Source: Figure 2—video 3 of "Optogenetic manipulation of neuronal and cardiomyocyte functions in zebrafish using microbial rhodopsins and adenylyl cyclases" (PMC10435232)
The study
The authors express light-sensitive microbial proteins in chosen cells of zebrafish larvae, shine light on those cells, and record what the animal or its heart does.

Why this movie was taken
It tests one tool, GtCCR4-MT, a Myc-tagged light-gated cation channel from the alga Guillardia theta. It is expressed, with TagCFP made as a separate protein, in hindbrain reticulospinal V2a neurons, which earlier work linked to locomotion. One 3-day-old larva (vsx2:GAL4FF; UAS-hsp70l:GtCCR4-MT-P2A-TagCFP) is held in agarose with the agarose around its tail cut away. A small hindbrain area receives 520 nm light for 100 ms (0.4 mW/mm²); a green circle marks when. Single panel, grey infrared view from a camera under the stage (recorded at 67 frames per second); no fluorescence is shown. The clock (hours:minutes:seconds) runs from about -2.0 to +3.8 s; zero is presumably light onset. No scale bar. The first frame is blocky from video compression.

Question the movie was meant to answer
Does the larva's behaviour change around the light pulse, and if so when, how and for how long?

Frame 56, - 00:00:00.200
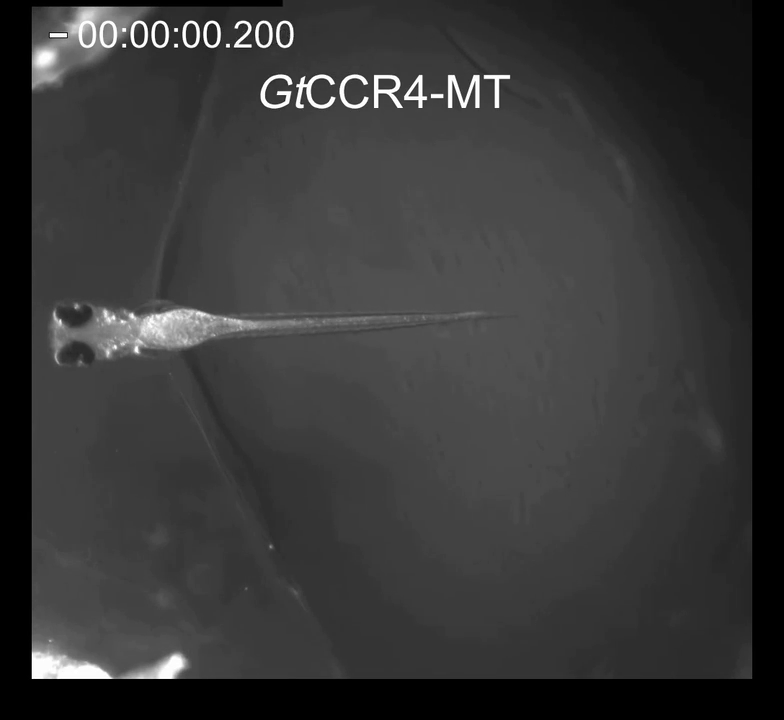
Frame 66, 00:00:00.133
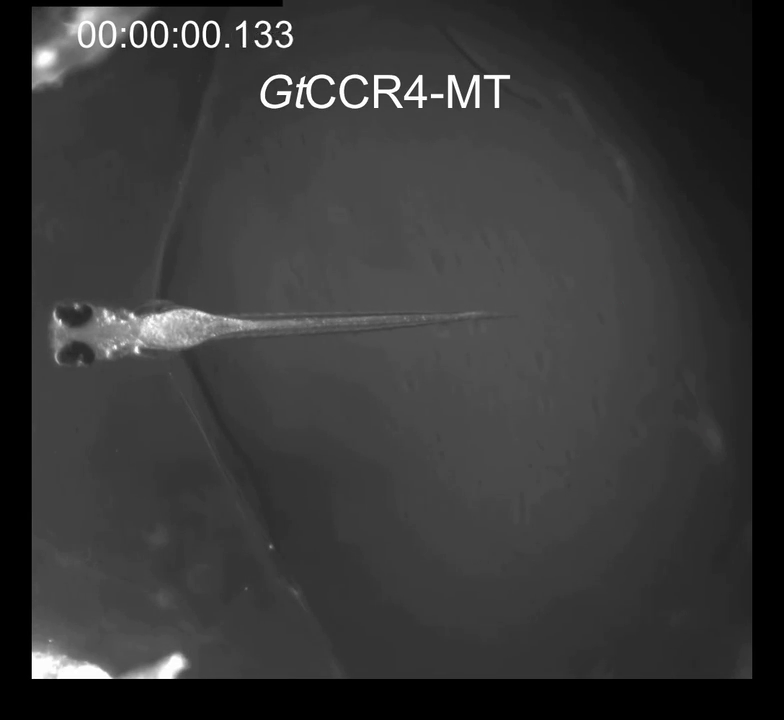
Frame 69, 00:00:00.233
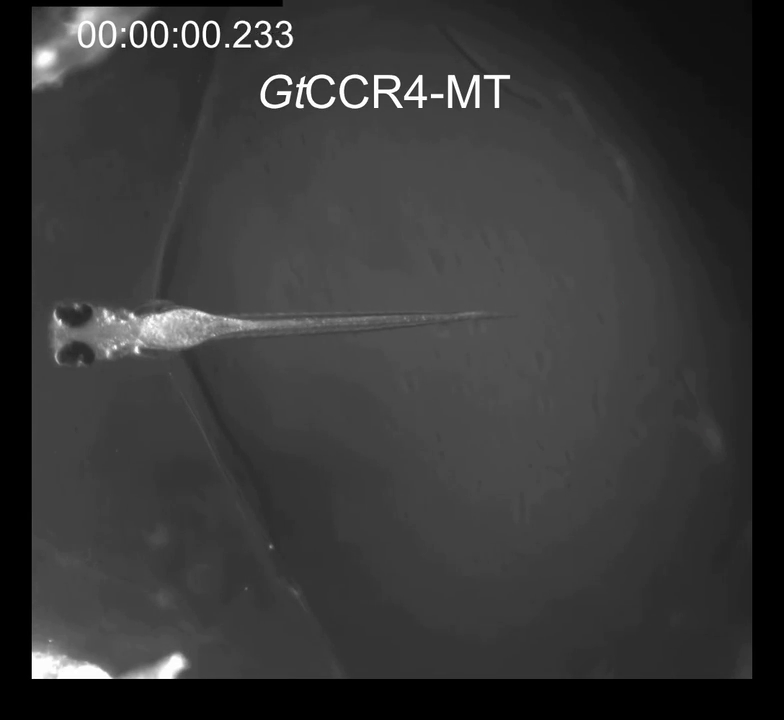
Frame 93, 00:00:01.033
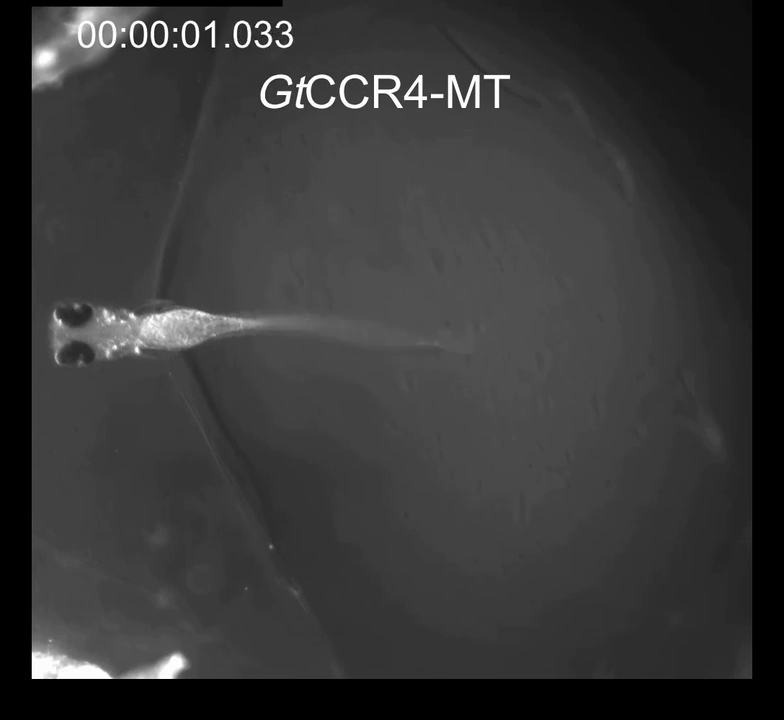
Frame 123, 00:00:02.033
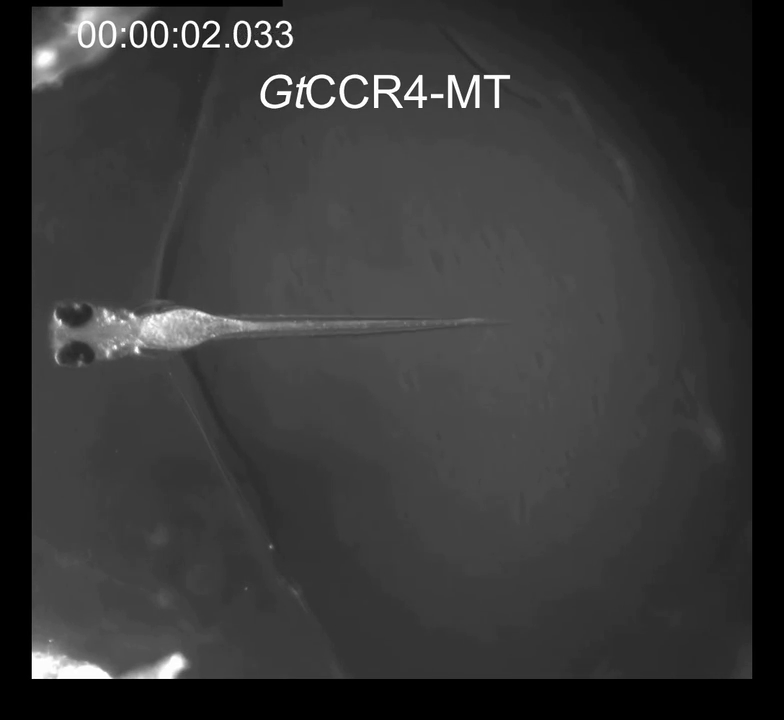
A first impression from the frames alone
Swimming starts nearly 0.8 s after light onset, long after the pulse and probably after channel closure. Seen: the light marker is present from 0.000 to 0.100 s. The tail stays straight in the sampled frames at 0.133, 0.233, 0.300, 0.466 and 0.633 s, and the notes report it essentially straight through 0.766 s. It is bent at 0.800 s. No twitch, drift or change of posture precedes the bend, so the visible response looks all-or-none. Known from the notes: GtCCR4 closes with a time constant of 30 to 40 ms in cultured cells, and another channelrhodopsin in these neurons moves the tail after about 0.056 s on average. Inference: direct channel current is unlikely to trigger the bout. A slow build-up in a recurrent hindbrain or spinal network, rebound after initial inhibition, a visual response to the flash, or a chance spontaneous bout could each give this delay. The delay itself is clear; its cause is open.

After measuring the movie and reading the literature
Delayed swim after hindbrain light is already reported
After a tenth-of-a-second green flash on the hindbrain, this one fish larva waited about 0.8 s before swimming, a delay the authors already report and plot for this light-gated channel, although its tail had shifted by about one pixel 0.2 s before the first obvious bend.

In this one trial the larva lies still through a 100 ms green pulse to its hindbrain and does not visibly bend its tail until 0.80 s, then beats until about 2.0 s. Frame differences confirm this. There are no frozen frames, and the same marker gives near-immediate movement in the KnChR and CrChR2 movies.

One detail of the first reading is wrong. Sub-pixel registration, checked on a synthetic shift, shows the tail moving sideways by about 1 px from frame 80 (0.60 s), outside its pre-light range, while head and yolk stay still. This pre-bend is seen in 1 of 2 GtCCR4 movies, is blurred in time by compression, and matches the size of the lasting posture change after the bout. It still comes half a second after the pulse.

The delay is not new. The authors state that GtCCR4 takes longer than CrChR2 and give 1.16 +/- 0.445 s for this line. Figure 2D shows a late burst, and Figure 3 supplement 1 plots latencies beside siblings. About 13 of 24 GtCCR4-MT responses are prompt, so this movie shows the slow part of a mixed distribution.

Is the bout caused by light? One trial cannot show it. At group level it is likely: about 9 of 35 at-risk expressing trials began moving at 0.3-3 s, against 2 of 48 sibling trials (read by eye from the plot). Siblings saw the same light, which argues against vision or a brain photoreceptor acting alone; eyeless fish were not tested.

Why late is untested. The channel closes with tau near 45 ms in cultured cells, so little current should remain. CoChR closes about as fast yet acts at once, so closing speed does not set latency. I favour slow build-up to threshold, as in tadpole reticulospinal neurons after touch and as weak midbrain stimulation suggests in larval zebrafish. Several measurements do not fit simple weak drive: GtCCR4 currents match CrChR2 and saturate well below the light used, its tail movements are no weaker, the one response at the lowest light was fast, and ChrimsonR, the other late tool, did not differ significantly from siblings. Poor expression in vivo, which the authors suggest, could reconcile the first two. Rebound, residual current and chance remain open.

Verdict: a real delay, already reported and plotted; cause inferred; low novelty.

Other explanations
1. Chance spontaneous bout (about 10%). Pooled siblings give 15 bouts in 144 trials of 8 s, about 0.013/s, so P is about 0.01 in a 0.7 s window; about 0.55 are expected at 0.3-1.5 s among at-risk MT trials against 6 read off the plot. One trial cannot exclude it, movies are picked as examples, and siblings lack the channel, so they do not give the spontaneous rate of expressing fish.
2. Visual or non-visual response to green light (about 10%). Siblings got the same light: 8.33% of trials moved against 50%, and 0 of 4 MT-sibling bouts came before about 1.9 s; 1 KnChR-sibling bout came at about 0.15 s, with blue light. A light response that needs a primed network is not excluded; no eyeless fish were tested.
3. Rebound after initial inhibition (about 12%). The tail was already still, so inhibition would be invisible. Prompt responses in about 13 of 24 argue against it. Untested.
4. Residual or slow channel current in vivo (about 10%). Closing was measured only in cultured cells.
5. Movie or clock artefact (below 3%). The same clock gives near-zero onset in 2 of 2 fast-channel movies and there are no frozen frames.

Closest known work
Nearest: PMC10435232 (opened; source paper): same line, same assay, same delay, plotted with siblings. Left as new: only a 1 px tail shift 0.2 s before the bend, in 1 of 2 GtCCR4 movies.
PMC6292811 (opened, passages): Xenopus tadpoles; a brief touch gives long, variable delays (median about 100 ms behaviourally) because reticulospinal neurons receive excitation lasting nearly 1 s that builds to threshold. Same logic in probable homologues; differs in species, stimulus and a typical delay about eight times shorter than here.
PMC10545542 (opened, passages): larval zebrafish MLR stimulation recruits V2a reticulospinal neurons; weak current (0.1 uA) delays swimming to 1.22 +/- 1.97 s against 0.15 s at 1 uA. Same inverse relation of drive to delay; differs in that stimulation lasted 2 s, so swimming after stimulus end is not shown.
PMC10435233 (opened, passages): companion paper; ChRWR in the same neurons 0.0555 s, SpiRh1 3-4 s through Gq signalling. Same assay; different tool.
Kimura et al. 2013 (hindbrain V2a ChR) is known only from citations; not opened.

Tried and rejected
Intensity-centroid tracking of the tail: unstable at the 1-2 px level near the tip, so replaced by gradient registration with a synthetic 0.3 px control. Eye movement at the flash: the lower-eye signal steps by about 0.7-0.9 px soon after light (f64-69), but steps of similar size occur before light, so it is not evidence of a response. Pre-bend as a codec artefact: rejected as the sole cause, because the change has one sign along the tail and is absent from head and background; its exact start stays blurred. Pre-bend as a general GtCCR4 feature: not seen in the second GtCCR4 movie. Frozen frames: none. Literature searches for photomotor responses and for optogenetic after-discharge in larvae gave no closer case. Tests needed but not possible here: full-rate frames, numerical latencies, sibling movies, recordings during the silent interval.

